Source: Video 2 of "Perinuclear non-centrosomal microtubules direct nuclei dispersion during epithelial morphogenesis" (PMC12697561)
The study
The authors film living Drosophila embryos around germband extension, when epithelial cells intercalate and the tissue lengthens. They knock down microtubule-binding proteins and ask how microtubule networks are organised and how nuclei are positioned along the apical-basal axis.

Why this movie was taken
It compares microtubules in a control embryo (left panel) and an embryo expressing shRNA against Patronin (right panel), a CAMSAP-family protein that binds microtubule minus ends and is often implicated in stabilising microtubules not attached to centrosomes. Both express Jupiter:GFP, which labels microtubules, shown in greyscale; there is no separate marker for centrosomes, nuclei or cell outlines. Each frame is a maximum-intensity projection of spinning-disk confocal planes, so depth is collapsed. Frames are 15 s apart, shown at 15 frames per second. The clock runs from -30:00 to 25:00; it is printed with "s", but the frame interval shows it is minutes:seconds. Zero is presumably the onset of germband extension (not stated for this movie). Scale bars 10 µm.

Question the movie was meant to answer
Does reducing Patronin change the amount, arrangement or persistence of microtubules over this period, and if so, where and when?

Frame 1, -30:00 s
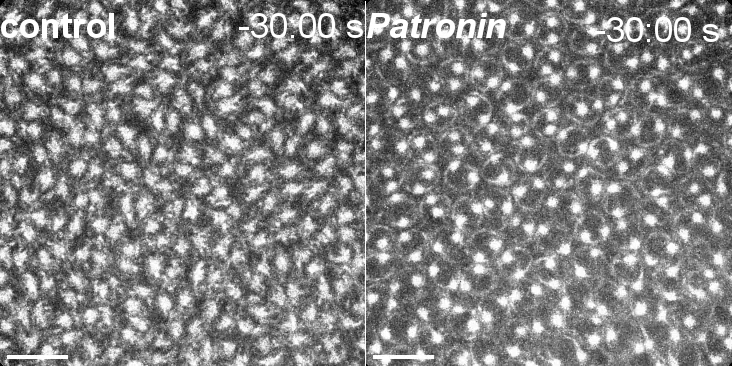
The epithelium is probably still being built at this point. Half an hour before the presumed start of germband extension, a Drosophila embryo is normally cellularising, as membrane furrows grow down between the cortical nuclei. In other work at this stage, each nucleus carries a pair of apical centrosomes, whose microtubules extend basally around it as a basket that lets the nucleus elongate (PMC6162459). Later, many epithelial microtubules lose their centrosomal attachment, and their minus ends then need protection, a role often given to Patronin. The experiment asks how much of the network depends on that protection.

Jupiter:GFP suggests that centrosomes organise microtubules in both embryos, but with very different surroundings. Control microtubules form broad, ragged clusters, about as numerous and as closely spaced (nearest neighbour about 3 µm) as the compact foci of the Patronin-knockdown embryo. Both are therefore probably centrosomal asters, many in pairs. Control asters send out fibres that merge into a dense meshwork. Knockdown asters are compact, about 1.5 µm across, with only sparse fibres between them, some curving around dark discs 4–5 µm wide, likely nuclei.

Nucleation at centrosomes therefore seems to persist without Patronin, while the surrounding microtubules are depleted or less stable. A difference in stage, imaging depth or contrast scaling could exaggerate this, and one frame cannot show persistence.

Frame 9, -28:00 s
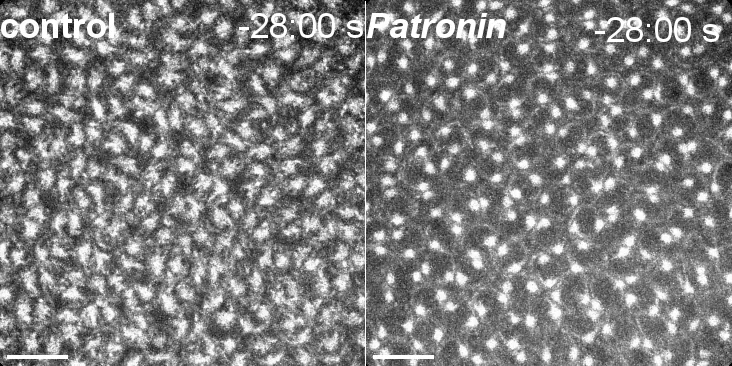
The difference between the embryos is sustained. Over two minutes neither network changes its overall arrangement, so the sparse microtubules after Patronin knockdown are not a momentary fluctuation.

In the knockdown embryo, individual foci can be followed throughout. Many keep their partner nearby while drifting together by a micron or two, as expected if they are centrosomes held with their nuclei. The fibres between them are less constant: some arcs around the dark discs fade within about 30 s, while others last at least 45 s, and one focus keeps a tapering tail for over a minute before it shortens. Probably the centrosomes keep nucleating microtubules, but few accumulate beyond them. Loss of unprotected minus ends would explain this, though fibres could also be leaving the imaged planes.

Control clusters keep changing their ragged outlines between frames, yet the meshwork stays dense. This suggests steady turnover within a maintained population, but 15 s sampling cannot separate growth, shrinkage and sliding.

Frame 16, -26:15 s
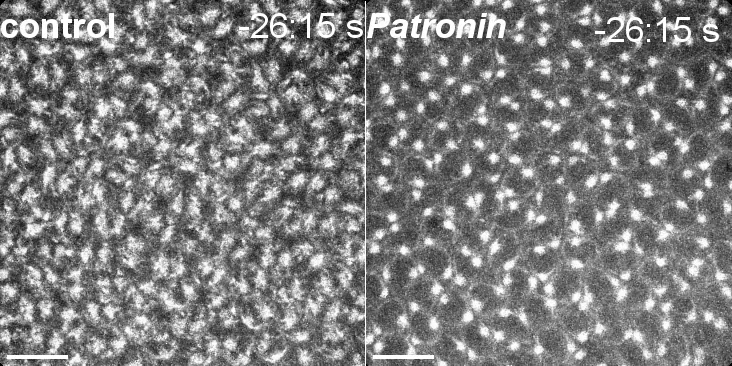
The Patronin-knockdown embryo still confines most of its microtubules to the foci, and no wider network has built up in nearly two minutes. The foci shift together by only about a micron and many pairs stay together, so the likely centrosomes keep their asters while the fibres around them come and go. One long arc bridging two neighbouring nuclei is distinct at -27:45 but largely lost by -27:00. The rate of loss cannot be separated from movement out of the imaged planes.

Dark discs with thin microtubule rims are now somewhat easier to see across the knockdown field, with foci at their edges. This strengthens their reading as nuclei. They could be moving slightly relative to the imaged planes, or the fibres over them could be thinning; a small focus drift would look the same, so this is not yet evidence of altered nuclear positioning.

Control microtubules remain dense between clusters whose ragged edges keep remodelling. The brightest parts of those clusters shrink by about a quarter in area, while typical brightness elsewhere holds. The knockdown foci lose somewhat less, about a sixth, so bleaching could explain much of this; a faster loosening of the control asters is possible but not yet distinct.

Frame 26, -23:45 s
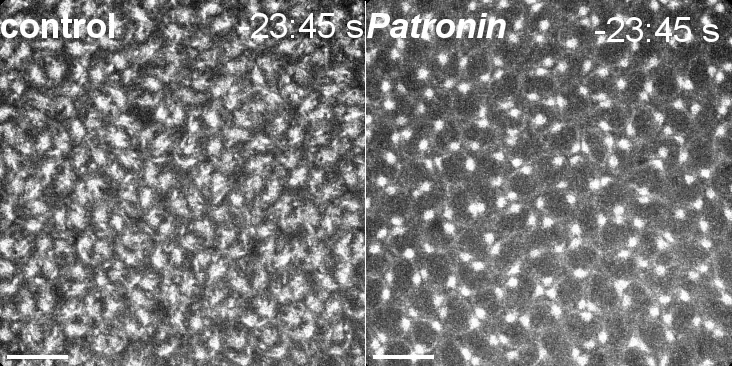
Control microtubules are beginning to show more curvature within their dense network. Several ragged clusters resolve into short arcs or partial rings: one ring persists from about -25:45 to -24:15, while a long arc, clear at -24:30, has changed shape by -23:45. These may be bundles bending around the tops of nuclei, as in the perinuclear basket known at this stage. However, their dark centres are only about 2 µm wide, smaller than the nuclear discs in the knockdown, so they could equally be gaps within apical arrays. Most clusters remain irregular, so this is a modest rearrangement.

In the Patronin-knockdown embryo, compact foci still dominate. Sparse fibres now trace the borders of many nuclei, and a few foci draw out into tapered, star-like shapes. Centrosomes can therefore probably still supply some perinuclear microtubules without building a control-like meshwork. The discs remain readily visible, but collapsed depth leaves open whether the nuclei have moved apically or less microtubule signal covers them.

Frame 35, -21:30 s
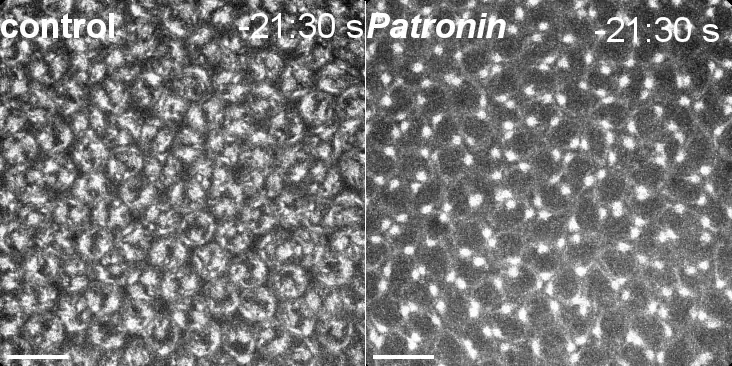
Control microtubules are resolving into perinuclear baskets. Arcs seen at -23:45 have become partial or nearly complete rings in many cells, gradually and mainly after -22:30, most clearly in the lower field and along one side. Their outer width is about 5 µm, close to the nuclear discs in the knockdown, so my earlier doubt that these were only small apical gaps now looks weaker. Some arcs and rings keep their place for a minute or more while their fine texture changes, suggesting a maintained array with turning-over microtubules. Nuclei may be meeting the imaged planes, or bundles may be gathering around them. The patchy distribution could partly reflect embryo curvature, which samples different depths.

The Patronin-knockdown embryo does not make this shift. Its paired foci persist, and only thin strands outline the nuclei, forming a faint, slightly more continuous lattice. Centrosomal asters thus seem able to supply perinuclear microtubules but not the thick baskets of the control, consistent with Patronin helping microtubules accumulate away from centrosomes.

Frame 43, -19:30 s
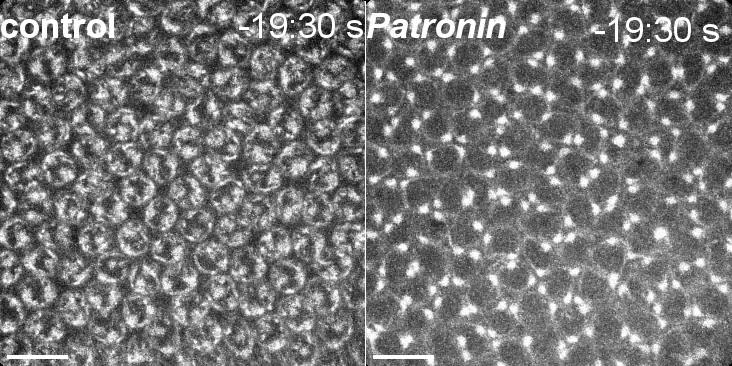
Control microtubules are leaving compact asters and now line nuclei across much of the epithelium. Perinuclear baskets include central cells that had mostly irregular clusters at -21:30. The change is uneven at first and clearest after about -20:30, with many rings becoming more continuous. The area of the brightest clusters halves over the same two minutes, whereas the knockdown foci hardly lose any. Bright patches inside many rings are probably what remains of the apical, centrosome-rich part of the basket. The loss of bright clusters together with the gain of rims suggests redistribution away from centrosomes, although nuclei rising into the imaged planes could contribute.

The Patronin-knockdown embryo keeps its foci and thin nuclear outlines but gains no comparable baskets. Its centrosomes probably still launch longer microtubules: a bundle joining two neighbouring foci around -20:30 is largely gone by -19:45, while fine strands elsewhere appear and fade. The missing feature is therefore probably a lasting, dense perinuclear population, although strands leaving the imaged planes would also seem to disappear.

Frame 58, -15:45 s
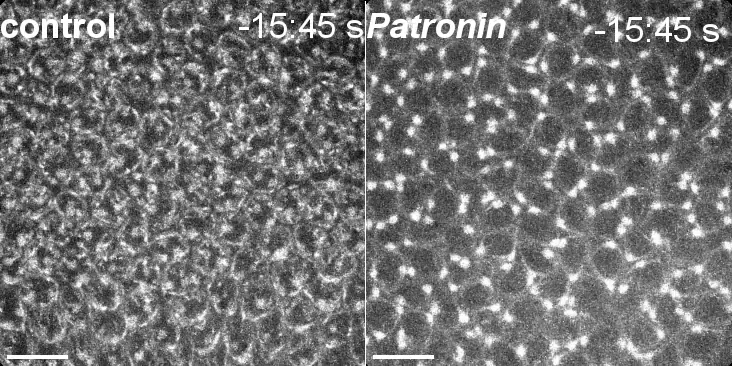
The control asters keep dissolving while a finer, denser microtubule network spreads. Bright-cluster area falls by another two-thirds, to about a sixteenth of its value at -30:00, yet typical brightness across the field hardly changes. The knockdown foci lose only about an eighth over the same period, so bleaching alone does not explain the control loss. Microtubules are probably being released from centrosomes and retained elsewhere in the cell. Perinuclear rings, still crisp at -19:00, lose definition first along the lower edge and one side, then across most of the epithelium between about -17:30 and -16:30, leaving short arcs and small clusters. This could be the same redistribution, or nuclei and baskets moving relative to the imaged planes of a curved embryo. My term "lasting" for the baskets was too strong: as distinct rings, they persist only for minutes.

The Patronin-knockdown embryo makes no matching transition. Its foci and nuclear outlines persist, and one focus extends a tapered tail beside a nucleus from about -17:00 to -15:45. Centrosomal asters can therefore probably support some longer bundles for at least a minute, but these still do not build into a control-like meshwork.

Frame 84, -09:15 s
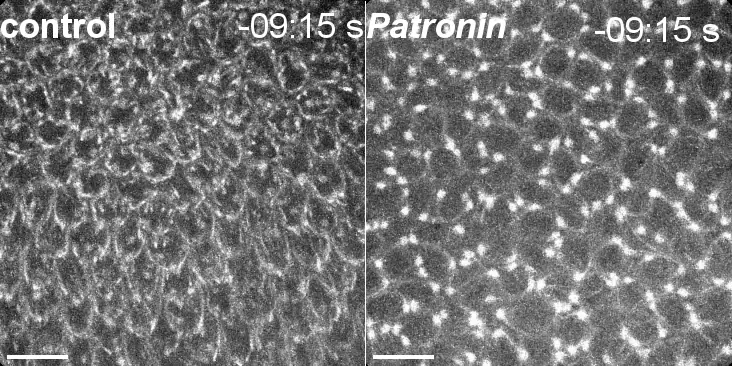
The control cells show microtubule rims around their nuclei again, so the fine network at -15:45 did not replace the baskets, and sampled depth probably contributed to their blurring. The compact bright asters do not return, however, which fits a lasting loss of centrosomal microtubules. From about -14:45 to -11:30, arcs return first in the lower field and spread upward, while dark nuclear-sized spaces open farther up. By -09:15 the lower cells carry long, roughly parallel strands and open U-shapes, probably apical-basal bundles along the cell sides seen obliquely. The lower tissue meanwhile slides about 1.6 µm away from the upper tissue, which barely moves, so this sheet is being stretched by about 5%, mostly after -12:45. Cell tilting or a pull from neighbouring tissue would fit, but no outline marker separates these.

The Patronin-knockdown embryo builds no such bundles. Its paired foci persist beside the nuclei with thin connecting strands, and some dark discs look wider, which could reflect nuclei at a different depth or broader cells. Centrosomal asters still do not substitute for the long lateral arrays of the control.

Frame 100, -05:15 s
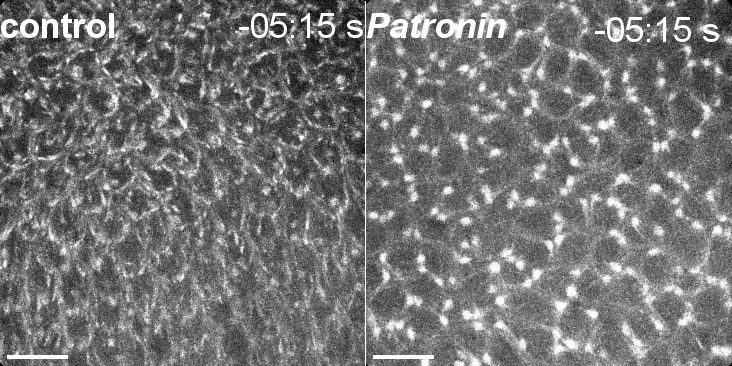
The control epithelium is probably being pulled toward its strand-rich side, and its microtubules align with that movement. The whole visible sheet slides about 2.2 µm that way in four minutes, nearly uniformly. Oblique and roughly parallel strands meanwhile reach into cells farther from that side that had rounded baskets at -09:15, so the strands are not simply carried there by the moving tissue. In the lowest cells, the U-shapes break into finer, shorter streaks, mostly after about -07:15. Baskets higher up still form, with several clear rings from -07:15 to -06:00, but many are open, angular arcs by -05:15. In other wild-type embryos, ectoderm cells begin stretching toward the invaginating mesoderm about ten minutes before germband extension (PMC11081494). That could drive this, but no furrow is visible here, and embryo rolling or changing depth would look similar.

The Patronin-knockdown embryo keeps its paired foci and thin nuclear outlines, and its tissue moves by only about half a micron. A few foci carry forked or tapered tails, but no aligned strand field develops. Its cells may simply not be tilted this way, so the missing strands cannot be blamed on Patronin loss alone.

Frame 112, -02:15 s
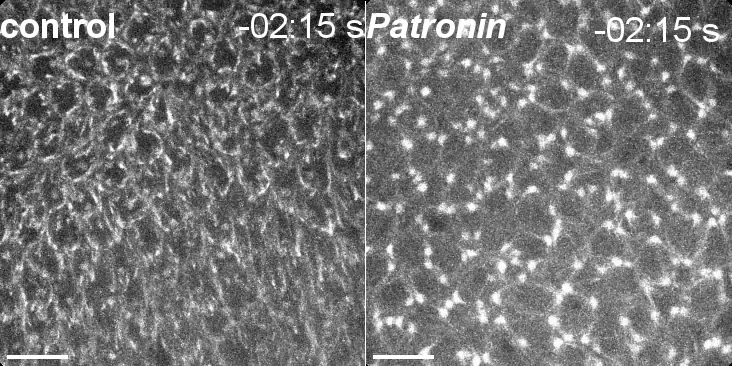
The control cells near the strand-rich region are probably still being stretched or tilted, but their upper neighbours now show deeper, nucleus-level cross-sections. From about -04:15, dark nuclear-sized spaces become clearer across the upper field, each bordered by microtubule arcs, while cells in the middle show longer U-shapes that taper into parallel strands. The aligned zone I described as spreading upward is therefore not simply replacing the rounded baskets; both coexist along a gradient, as expected if neighbouring cells are sampled at different depths and angles.

One lateral strand can apparently be followed for the full three minutes while it drifts roughly 3 µm toward the lower field. Control bundles can thus probably persist as the tissue moves, even if their individual microtubules turn over.

The Patronin-knockdown embryo keeps its paired foci and thin nuclear rims. A few fine, curved fibres briefly sweep around nuclei between about -04:15 and -03:15, so polymerisation away from the foci is not abolished, but these fibres do not thicken into bundles.

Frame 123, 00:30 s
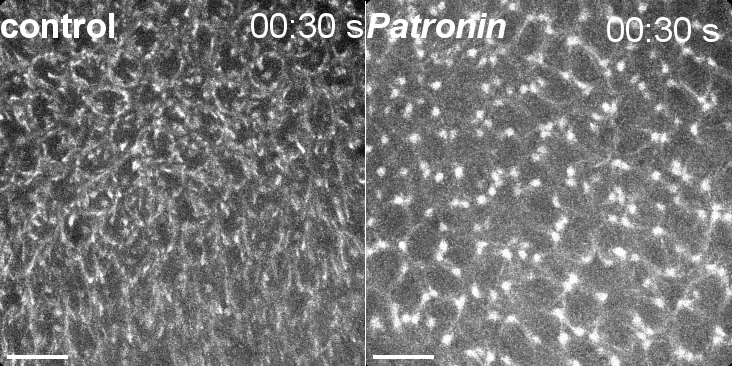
The control epithelium keeps its perinuclear arrays while its whole field swings sideways. Cells first continue drifting one way, then from about -01:15 move back together by roughly 2 µm, which looks more like the embryo shifting than cells rearranging. One thick microtubule arc stays beside the same upper-field nuclear space throughout, so at least some bundles last nearly three minutes. In the middle of the field, several dark spaces clear at -01:00 become crossed by short strands and dots by 00:30, probably as nuclei leave the imaged planes or cells tilt. The lower strands remain roughly parallel, only finer.

The Patronin-knockdown tissue begins to move unevenly. Foci at one side and in the lower field travel about 2–2.5 µm, those elsewhere nearer 1–1.5 µm, all keeping their local arrangement, so neighbouring regions may be starting to slide past each other. Thin fibres between some foci now form longer, more angular outlines. One branched group in the central-right region persists from about -00:30 to 00:30 while changing shape, so a few longer non-focal arrays can form, though they stay sparse. Some enclosed spaces are elongated or about 7 µm wide, so fibres may now follow cell borders, and these cells may be deforming too.

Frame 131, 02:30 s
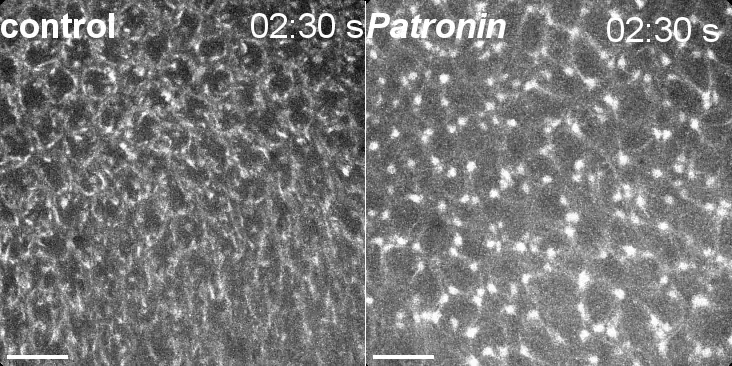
The control sheet reverses direction. All of it, not only one arc, moves about 3 µm away from the strand-rich side, mostly after 00:45, and nearly uniformly, so a relaxing pull or a shift of the whole embryo could explain it. More upper-field nuclear spaces become dark, round and well separated, most clearly from about 01:15, each with an incomplete microtubule rim. The nuclei are probably better centred in the imaged planes, but projected depth cannot show whether they migrated within their cells. Parallel strands persist in the lower field, so the gradient remains.

The Patronin-knockdown tissue shears. Foci in its lower field travel about 2–3 µm sideways in two minutes, whereas those in the upper field move only about 1–2 µm, and on one side less than a micron. A rigid drift of the embryo would not produce that gradient, so this may be the start of germband movement. The foci themselves persist. The branched group from 00:30 largely fades by 01:15, while a tapered bundle at the far upper edge lasts over a minute. Some non-focal bundles can therefore persist, but they remain rare.

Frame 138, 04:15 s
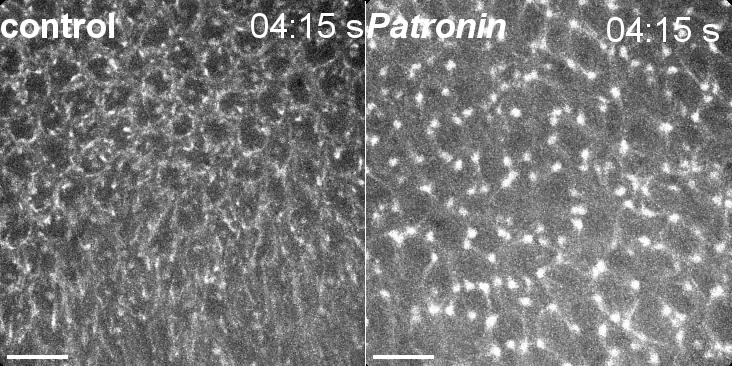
The Patronin-knockdown epithelium keeps shearing. Centrosome-like foci in the lower field move together by about 2.5–3 µm, mainly sideways, while those higher up shift about 1.5–2 µm, mostly along the other axis. Such uneven motion suggests shear between neighbouring cells more than simple whole-embryo drift, and fits early germband extension. Foci bordering one nucleus largely keep their arrangement as they travel, so centrosomes and nuclei probably still move as units despite the sparse network.

Knockdown cells still form occasional longer bundles. One appears faintly by about 03:00, links two foci clearly by 03:30 and remains at 04:15, whereas a thin loop around a lower nucleus fades sooner. Centrosomal foci may help form or anchor these bundles, but few accumulate.

The control sheet continues away from its strand-rich side, by another 2.6 µm and almost uniformly, so this could be tissue flow or the embryo turning. Its cells keep incomplete perinuclear rims above and dense strands below. Mid-field strands become somewhat longer and more oblique from about 03:30, probably as cells tilt, although changing depth could contribute.

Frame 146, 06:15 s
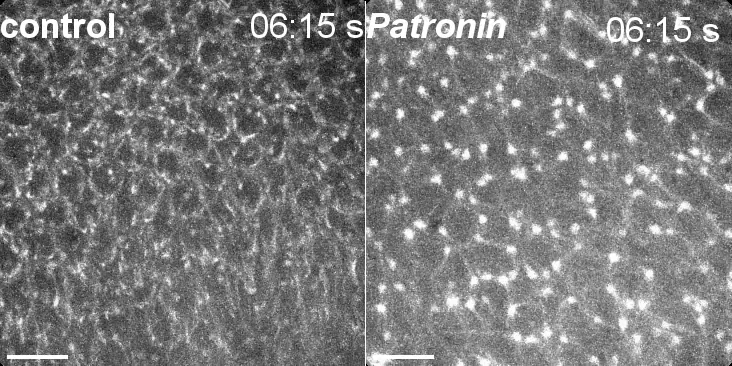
The Patronin-knockdown epithelium keeps flowing unevenly. Foci in the lower field move sideways by nearly 3 µm, while higher ones shift about 2 µm, mostly away from that region. A lower row of foci keeps its order as it travels, so neighbouring cells appear to shear without an obvious exchange of neighbours, although no outline marker can confirm this.

The knockdown cells can still assemble unusually long microtubule strands. One bright focus gains a fine fibre more than 10 µm long, faint at 05:00, clear by 05:15–05:30 and largely lost by 06:15. A shorter arc on its other side fades less completely. Centrosomal outgrowth therefore seems possible, but retention remains poor; movement out of the imaged planes could also shorten the fibre.

The control sheet slides another 2.4 µm away from its strand-rich side and slows toward the end. Even so, rounded, microtubule-rimmed nuclear spaces extend farther into the formerly strand-rich zone by 05:30–06:15, so this is not tissue being carried in. Those cells are probably becoming less tilted or being sampled at another depth, rather than dismantling lateral bundles, which remain lower down.

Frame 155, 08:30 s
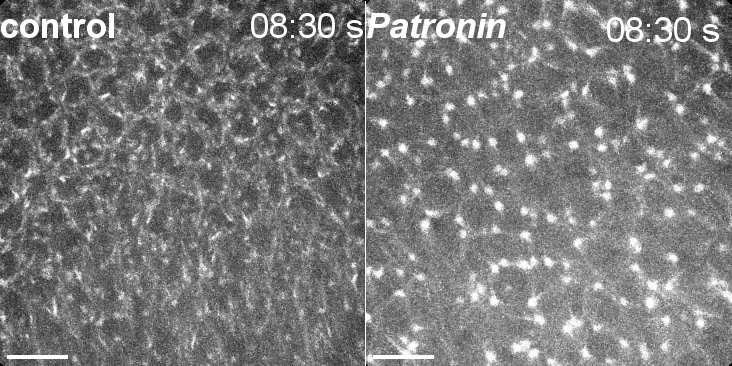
The control tissue stops and turns. Its slide away from the strand-rich side ends at about 07:15, and the sheet then starts back toward that side, already by up to 2.5 µm on one flank. In other wild-type embryos the mesoderm's pull on the ectoderm fades around seven to nine minutes into extension (PMC11081494), so a change of forces is plausible, but nothing here reports force. Nuclear spaces stay clear in the upper field, while mid-field ones blur into short oblique strands by 08:30.

The Patronin-knockdown epithelium makes no such turn. A lower row of foci advances about 4 µm, partly sideways and partly toward the upper field, with its order intact, while upper foci move 2–3 µm in a similar direction. Against this flow, three foci that began in a file close into a compact triangle by about 07:30 and stay there. Their cells' apices could be converging or exchanging neighbours, but the centrosomes could equally be shifting within cells.

Some knockdown bundles are retained better than I suggested at 06:15: one faint strand beside a nucleus travels with it for the full interval. Another, running obliquely from a focus, is distinct from 07:30 to 08:00 and faint by 08:30. Patronin loss leaves a few persistent bundles but still no dense network.

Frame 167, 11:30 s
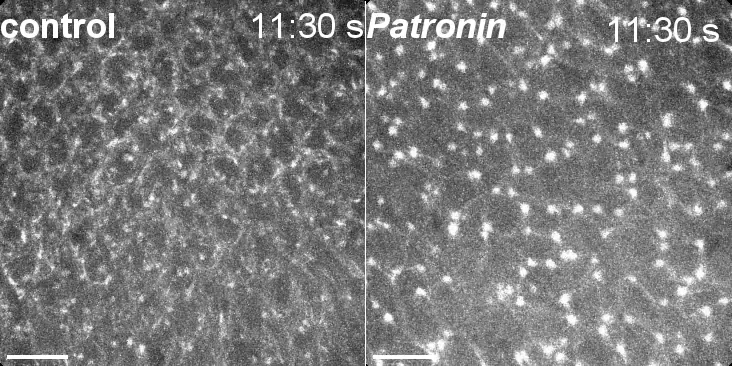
The control epithelium now streams quickly. Its whole sheet travels about 8 µm in three minutes, nearly 3 µm per minute, mainly toward the formerly strand-rich side and slightly sideways, probably as germband movements accelerate. Cells with rounded, microtubule-rimmed nuclei are therefore carried into the lower field, and the shorter, finer strands there belong partly to different cells from those at 08:30. The microtubules ride along: rims and bright bundles can be followed beside the same nuclear spaces as they travel. The changed view therefore need not mean that strands were dismantled.

The Patronin-knockdown epithelium moves at about half that rate, mainly sideways. Foci through its central and right-hand cells travel about 4–5 µm, and a mid-field row keeps its order while becoming straighter. The compact triangle also persists, although one focus moves slightly away from the other two. These cells mostly move together, with limited local stretching rather than a clear neighbour exchange.

One elongated knockdown focus resolves into two by about 10:00, nearly 2 µm apart, either neighbouring centrosomes separating or one pair splitting. A fine strand linking two other foci lasts the full interval as they part from about 5 to 6.5 µm, so some linking microtubules survive tissue movement.

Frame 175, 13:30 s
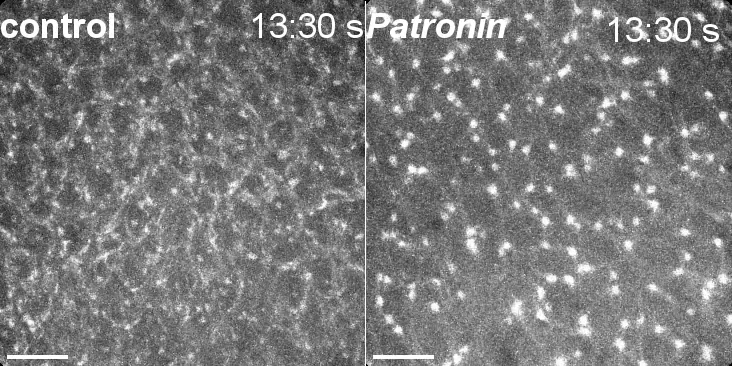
The control germband is probably converging and extending. Its cells stream another 7–8 µm in two minutes, about twice the knockdown's speed. The sheet now also deforms: it lengthens sideways by roughly 3% per minute and shortens by a similar rate along the perpendicular axis. Rounded spaces with partial microtubule rims reach the lower field largely because those cells are carried there. A bright bundle on the right, present from about 12:15, moves with its cell, so microtubule bundles survive rapid flow. Oblique strands cross the middle by 13:15.

The Patronin-knockdown epithelium keeps flowing, but its course turns. Foci across the field travel about 3.5–4 µm, still sideways but now also toward the lower field, whereas they moved partly upward before 08:30. The compact triangle and mid-field row travel with their neighbours and keep their order, although the row loses some straightness. Sideways lengthening is slower, just over 1% per minute, without clear convergence. Different position on the embryo could account for this.

Knockdown microtubules still link a few foci. A fine strand along one nucleus stays visible through 13:15, then fades by 13:30, while a curved link between two other foci is clear only around 12:30–12:45. No dense network accumulates.

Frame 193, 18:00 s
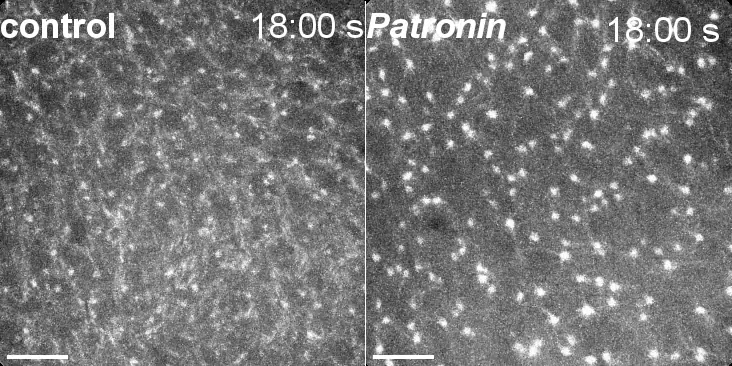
The control epithelium is converging and extending fast. Its cells stream about 16 µm in four and a half minutes while the sheet lengthens by about 5% per minute along one axis and narrows by about 4% per minute along the other, the pattern expected of germband extension. Much of the tissue now in view is therefore not what lay there at 13:30. Its microtubules stay dense but look different: rims and large arcs, clear through about 15:45, give way to fine oblique strands by 16:30–17:15, then to a hazy mesh with small bright foci. Newly arrived cells, reshaped cells or a changed depth could all contribute. Some foci are probably centrosomes, but unlike those in the knockdown they sit within abundant microtubules.

The Patronin-knockdown epithelium also lengthens, at almost 3% per minute, with little narrowing. Foci in the upper right travel nearly 8 µm, mainly sideways, while those at the left and bottom move about 5–7 µm, mostly toward the lower field. One compact mid-field cluster opens into several separate foci, mostly after 16:30, so centrosomes or their cells move apart locally, although neighbour exchange remains unproven. A fine strand trailing from an upper-right focus becomes clear at 15:45 and remains at 18:00, roughly 8 µm long, as its focus moves.

